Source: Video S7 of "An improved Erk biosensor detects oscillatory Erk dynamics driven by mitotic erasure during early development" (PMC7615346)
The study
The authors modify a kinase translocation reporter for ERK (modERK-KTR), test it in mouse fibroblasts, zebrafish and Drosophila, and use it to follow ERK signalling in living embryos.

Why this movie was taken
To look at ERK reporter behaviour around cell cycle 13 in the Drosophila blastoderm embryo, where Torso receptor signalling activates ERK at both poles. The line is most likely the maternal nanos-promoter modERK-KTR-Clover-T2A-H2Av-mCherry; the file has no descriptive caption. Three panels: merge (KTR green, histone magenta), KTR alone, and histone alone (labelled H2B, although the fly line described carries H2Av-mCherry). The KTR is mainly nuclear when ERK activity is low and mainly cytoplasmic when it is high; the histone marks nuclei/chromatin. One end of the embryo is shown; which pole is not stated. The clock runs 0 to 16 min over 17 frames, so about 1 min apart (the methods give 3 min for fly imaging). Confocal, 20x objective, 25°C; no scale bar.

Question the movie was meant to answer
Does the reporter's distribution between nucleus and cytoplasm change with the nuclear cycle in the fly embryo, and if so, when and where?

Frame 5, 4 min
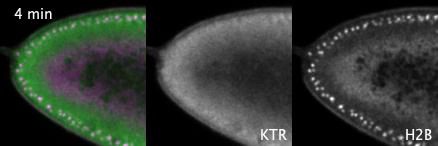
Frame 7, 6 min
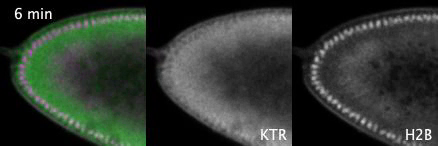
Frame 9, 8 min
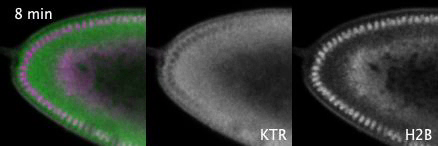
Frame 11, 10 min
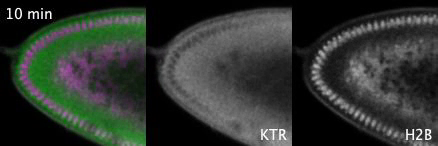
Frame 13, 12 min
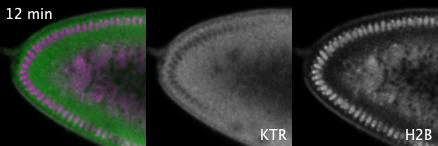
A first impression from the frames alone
Mitosis erases the polar KTR pattern, and each daughter generation must rebuild it as a gradient. Seen: polar exclusion disappears during mitosis, returns at 6 min around the tip, exceeds a third depletion beside the tip by 12 min and levels off, while distant upper-flank nuclei reach only about 15% by 16 min. The lasting difference is longer than the visible mitotic delay. Inference: continuous Torso input is probably read in interphase episodes separated by gaps, so downstream genes may integrate pulses. Erasure of the readout is visible; erasure of ERK activity itself is not proven once the envelope opens.

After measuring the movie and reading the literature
Polar ERK pattern vanishes in mitosis, returns graded
In two fly embryos the ERK reporter's nuclear exclusion near the anterior pole disappears at the thirteenth division and returns strongest at the pole; the paper already reports this loss and return from this movie, whether ERK itself switches off in the fly is untested, and the movie's clock probably runs three times too fast.

Untested first: no fly P-ERK staining through mitosis, mutant, inhibitor or transcription data accompany this movie, so ERK switching off, and genes reading pulses, cannot be judged here.

What is seen is solid but small. In 2 of 2 embryos, KTR exclusion near the anterior pole disappears at mitosis 13. In S7, 24 of 30 nuclei are clearly darker than their surround one frame before metaphase, 6 of 35 at metaphase. It then returns from the pole: three frames after metaphase, 13 of 14 nuclei at and beside the tip are dark and 0 of 24 elsewhere. Depletion reaches 36% beside the tip and 4-10% in the far upper flank, less than the 15% stated. Graded rebuilding was seen in 3 of 3 scorable interphases, including cycle 13 of S5. Trunk nuclei in late cycle 14 never exclude (0 of 164). The polar lead in division is about one frame, the difference lasts twelve.

Corrections. S7's clock says 1 min per frame, but nuclear elongation fits 2.5-3 min, and Methods and Fig S6A say 3 min. 'Return at 6 min' is about 18 min, roughly 6 min after the anaphase frame. Also, within S7's field the pattern just before division is nearly flat: far flanks 0.76-0.78, tip 0.73. My earlier statement that this spreads embryo-wide failed an independent surface test. In S5 exclusion reaches 14-24% of length (32 of 34), while mid-embryo nuclei only lose their enrichment. A broader early ERK gradient or a residual cell-cycle effect could do this.

Interpretation. Mixing when the envelope opens explains loss in every zone, including the trunk. Loss beside the tip while chromatin still looks interphase-like suggests earlier shut-off, but 3-min sampling cannot exclude leakage. Polar nuclei show no clear accumulation phase afterwards, unlike zebrafish daughters, so preserved phosphorylation is possible. That graded return reflects polar ERK is inference from known biology.

Source and literature. The paper's text and Fig S6A report this loss and return from Video S7; 5C and S3B show only stills; graded recovery and P-Erk loss are shown in zebrafish. Capicua imaging had already described a polar ERK readout punctuated by divisions and re-established each interphase. New here are a position-resolved fly curve, the broadening before mitosis 13, and the clock error: minor points, the last of practical use because rates read from S7 would be about three times too fast.

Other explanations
1. Envelope opening alone, ERK constant (45% as sole cause of loss). For: loss in all zones within one frame (24/30 to 6/35), trunk KTR rises too (1.08-1.09), no overshoot at the pole. Against: beside the tip only 1/4 nuclei remain excluded in frame 3 while chromatin still looks interphase-like, as the authors mark in S6A. At 3-min sampling early leakage is not excluded; the paper saw EEE reporter leak 1 min before mitosis.

2. Late-cycle-13 ERK-independent push of KTR outwards (35% that it contributes before division; not the cause of the cc14 gradient). For: S5 14-24% reaches 32/34 dark before mitosis 13 but only 31/64 in late cc14; trunk 38-52% loses nuclear enrichment over about 9 min (correlation 0.70, 0.58, 0.34, -0.03). Against: trunk nuclei only equalise (mean ratio 1.00; 23/51 dark at frame 10), are not visibly dark, and the paper reports modERK-KTR nuclear in mid-embryo in cc13. A wider ERK gradient in cc13 also fits: PMC12356409 reports the dpERK domain narrows from NC11 to NC14.

3. Mitotic-wave timing makes the gradient (<10%): one-frame lead against 12 frames.

4. Nuclear growth, elongation and blur (10% as main cause): elongation is similar near and far, depletion differs.

5. Bleaching, drift or scaling (<3%).

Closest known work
Nearest: PMC7615346 (opened, source). Same movie, same loss and return, named mitotic erasure; graded recovery measured in zebrafish. Left as new: only a position-resolved fly curve in two embryos, the pre-mitotic broadening, and the clock correction.

PMC5536913 (opened, passages): live Capicua; nuclear level essentially zero at the start of every interphase, rapidly re-established, low at poles, punctuated by divisions; recovery rate depends on ERK. Differs: a different ERK readout. It credits Grimm 2012, not opened.

PMC12356409 (opened, passages): Torso::pYtag, dpERK, miniCic over NC11-14, imaged once per cycle; domains narrow with time, Torso activity falls while dpERK rises. Differs: no mitotic dynamics.

PMC9167624 (opened, passages): original fly ERK-KTR; cites Johnson and Toettcher (not opened) that cumulative ERK dose sets fate, relevant to pulse integration.

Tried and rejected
- My first version said exclusion becomes embryo-wide before mitosis 13, from a cross-section ratio (0.86 at mid-embryo). A surface test does not support it: mid-embryo nuclei equalise (mean 1.00-1.02; 8/53 dark at frame 9, 23/51 at frame 10) and none are visibly dark. Claim withdrawn and narrowed.
- My first version said only one rebuild was measured; S5 surface data add a cc13 rebuild.
- Per-nucleus ring ratio is unreliable after about frame 10 because the ring enters dark elongated nuclei (tip 4/8 and beside tip 0/5 at frame 12, where images show clear exclusion); only earlier frames are used.
- Zones too small; crashed S5 run; early S5 cross-section frames unreliable; crop that missed the nuclei.
- S7 as a crop of S5: no constant frame offset, tips differ; treated as different embryos.
- Lineage tracking impossible: nuclei about 5 px, one section.

